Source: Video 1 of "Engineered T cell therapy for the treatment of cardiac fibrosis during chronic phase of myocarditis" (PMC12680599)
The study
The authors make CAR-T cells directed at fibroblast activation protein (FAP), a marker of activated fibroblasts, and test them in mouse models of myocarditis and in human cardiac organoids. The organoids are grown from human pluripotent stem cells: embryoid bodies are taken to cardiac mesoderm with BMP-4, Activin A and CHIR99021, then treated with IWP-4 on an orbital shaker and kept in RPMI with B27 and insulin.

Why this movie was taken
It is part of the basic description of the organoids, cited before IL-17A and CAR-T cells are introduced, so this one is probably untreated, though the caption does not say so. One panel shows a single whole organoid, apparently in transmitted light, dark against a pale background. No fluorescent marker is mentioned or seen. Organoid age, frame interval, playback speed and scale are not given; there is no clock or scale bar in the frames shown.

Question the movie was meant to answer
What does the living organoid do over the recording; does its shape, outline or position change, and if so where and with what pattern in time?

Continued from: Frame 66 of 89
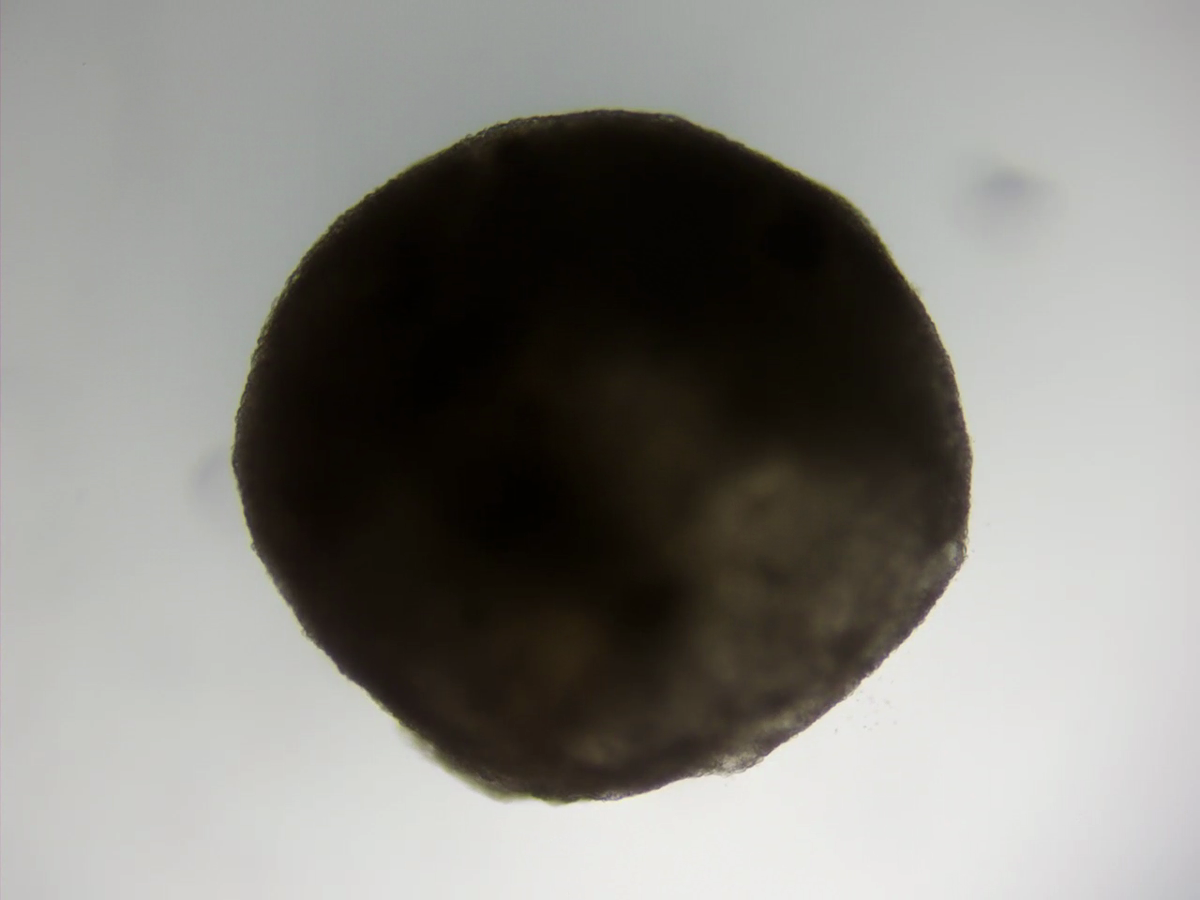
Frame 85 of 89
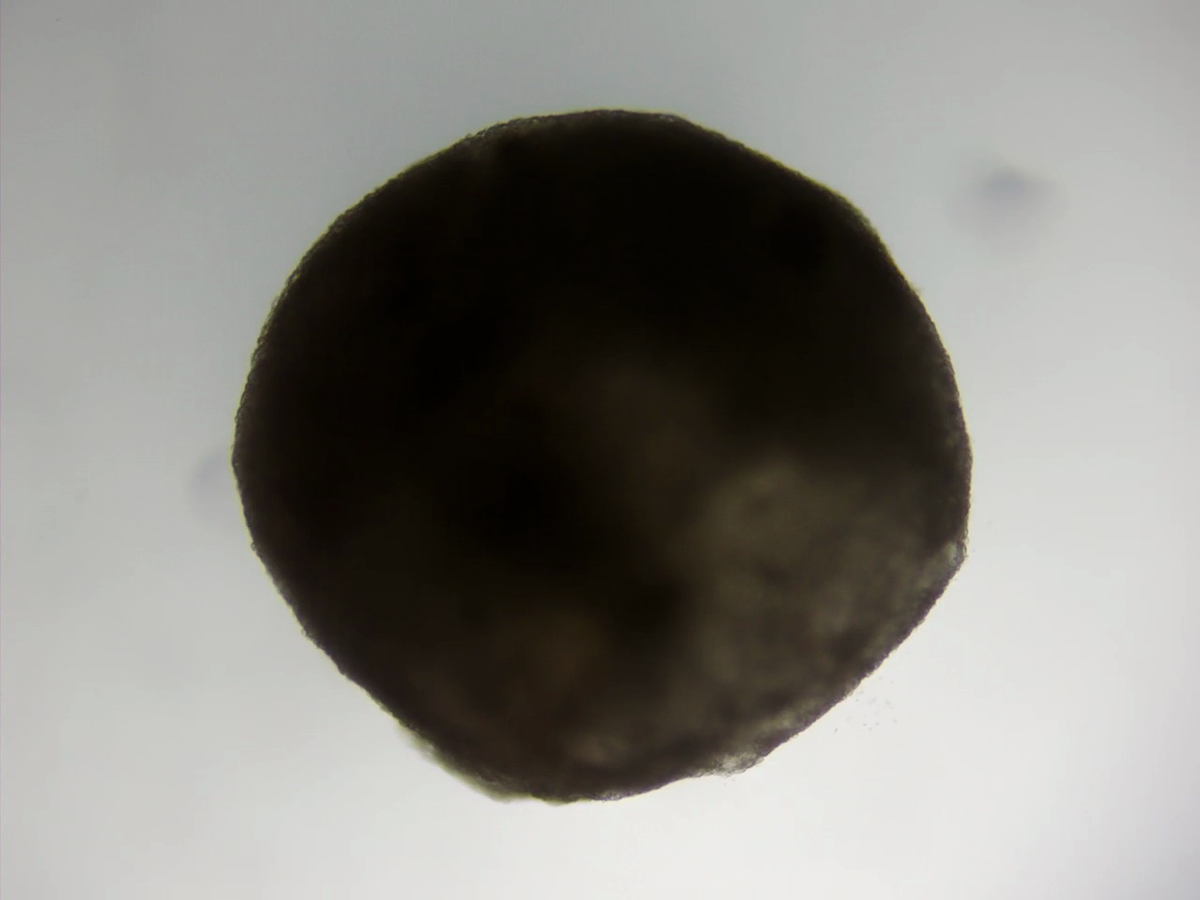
The organoid goes on beating, with inward pulls at about frames 69, 75 and 81, and rests again at the end of the interval. The spacing is still 6 or 7 frames. The dense flank and pole move perhaps a tenth less than at the start, while the thinner sector's margin moves as far as before; a change that small could come from where the frames fall within each beat. The outline, ragged fringe, thinner sector and pale inner patches all return, so none of the beats leaves lasting shortening, stretch or loss of tissue.

The best-supported reading is regular, fully reversible contraction of much of the ball, uneven around the border, with a little rocking possibly added. Randomly aligned myocytes probably cancel much of each other's pull in a ball without chamber-like fibre order, which could keep the movement small. The outline also misses shortening along the viewing axis. Conduction and cell identity remain unresolved here.

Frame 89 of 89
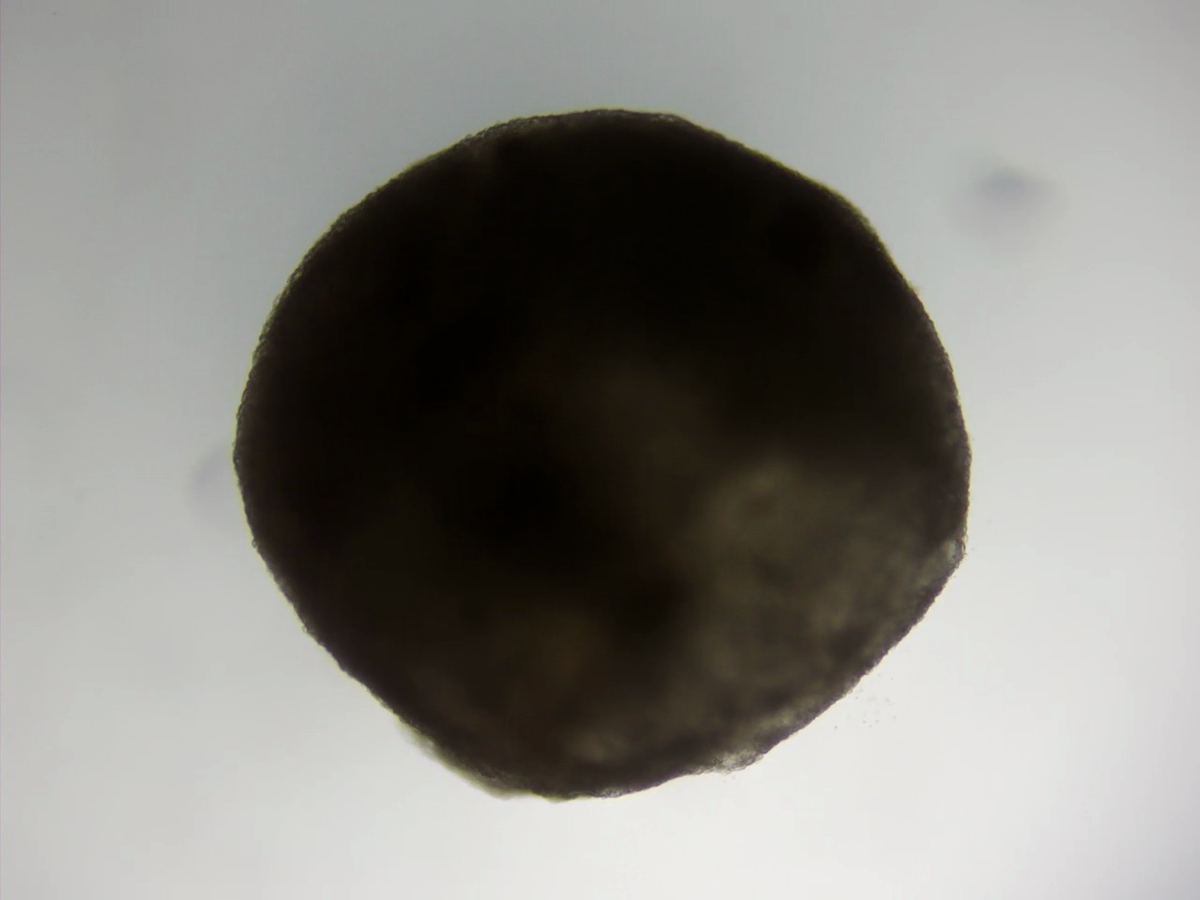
The organoid is contracting again as the recording ends. The border opposite the dense flank draws in first, at frame 87, by about 0.1% of the diameter. One frame later the flank, adjoining pole and thinner sector's margin pull in together, the flank by nearly half a percent, and they stay there while the opposite border already returns. The specks in the medium do not move. The order matches earlier beats, and the timing falls where the rhythm predicts, about 7 frames after the previous onset.

The abrupt onset suits a cardiac twitch, in which a near-synchronous calcium rise recruits cross-bridges quickly. The opposite side's head start might reflect where activation begins, an unequal length of contraction, or line-by-line camera exposure, and the outline cannot decide between them.

The movie stops before this pull recoils, so its reversibility is inferred from the thirteen complete beats before it. Across the record the organoid shows small, regular contractions without lasting change in shape; their true rate remains unknown.

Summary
The organoid beats regularly at low amplitude. The dense flank draws inward at about frames 4, 11, 17, 24, 30, 37, 43, 49, 56, 62, 69, 75, 81 and 88: 14 onsets, 6 or 7 frames apart (mean about 6.5). Each beat draws in the whole border and shrinks the projected area by about one percent. The flank and adjoining pole move most, by about half a percent of the diameter; the thinner sector's margin moves about 0.3% and the opposite border about 0.2%, while the centre stays nearly still. The inward step takes about one frame or less and the return about three. The first 13 beats recover to the same outline, which the tissue still holds at frames 34, 54, 66 and 85.

As is known from other stem-cell-derived heart tissue, pacemaker-like myocytes probably start each beat, gap junctions spread it and calcium drives sarcomere shortening. Calcium removal and elastic recoil would then restore the shape. The movie shows only the resulting movement.

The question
The living organoid makes small, rhythmic contractions and keeps its resting shape and position. The movie answers this clearly for timing in frames: 13 complete cycles and a fourteenth beginning at frame 88. It also shows where the border moves: everywhere, but unevenly, with the largest pull at the dense flank and pole. Shrinkage all round while the specks in the medium stay still makes rocking alone an unlikely cause, though some rocking could add to the unevenness. Beats per minute cannot be given without the frame interval. A faster rhythm disguised by sparse sampling is unlikely, because the recoil is followed over several frames, but is not excluded. Conduction and cell identity are not shown.

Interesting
1. The intervals never leave 6 or 7 frames, as expected when a nearly constant period is rounded to whole frames. One dominant pacemaker region could explain this. I am confident of the regularity, but only guessing at its source. Fast voltage imaging could locate the origin, and HCN block could test that current's role.

2. The border opposite the flank pulls in about one frame earlier, roughly 15% of a cycle, and lets go earlier too. A sweep of contraction could do this, but so could a camera that exposes the picture line by line, because much of the delay follows position down the frame. In another cardiac organoid, electrical activation crossed a 500 µm ball in about 15 ms [PMC11838751], and such organoids beat about 25 to 57 times a minute [PMC12657418]. A lag of 15% of such a cycle would be much longer, so ordinary conduction alone seems an unlikely cause. I am confident of the measured delay, not of its biology. Recording the organoid turned half a circle, or with calcium imaging, would settle it.

3. The flank spends about a third of each cycle drawn in. Two frames after onset it keeps about half of its shift, when the thinner sector's margin, at a similar level in the picture, still keeps about 85%. The thinner sector therefore relaxes later, perhaps because it is softer, more viscous or slower to clear calcium. I am fairly confident of the delay. Both regions return to an almost unchanging baseline, and beat size stays within about a tenth, so there is no clear fatigue. High-speed calcium recording with stiffness mapping, then troponin and collagen staining, could show the cause and whether fibrosis slows relaxation.

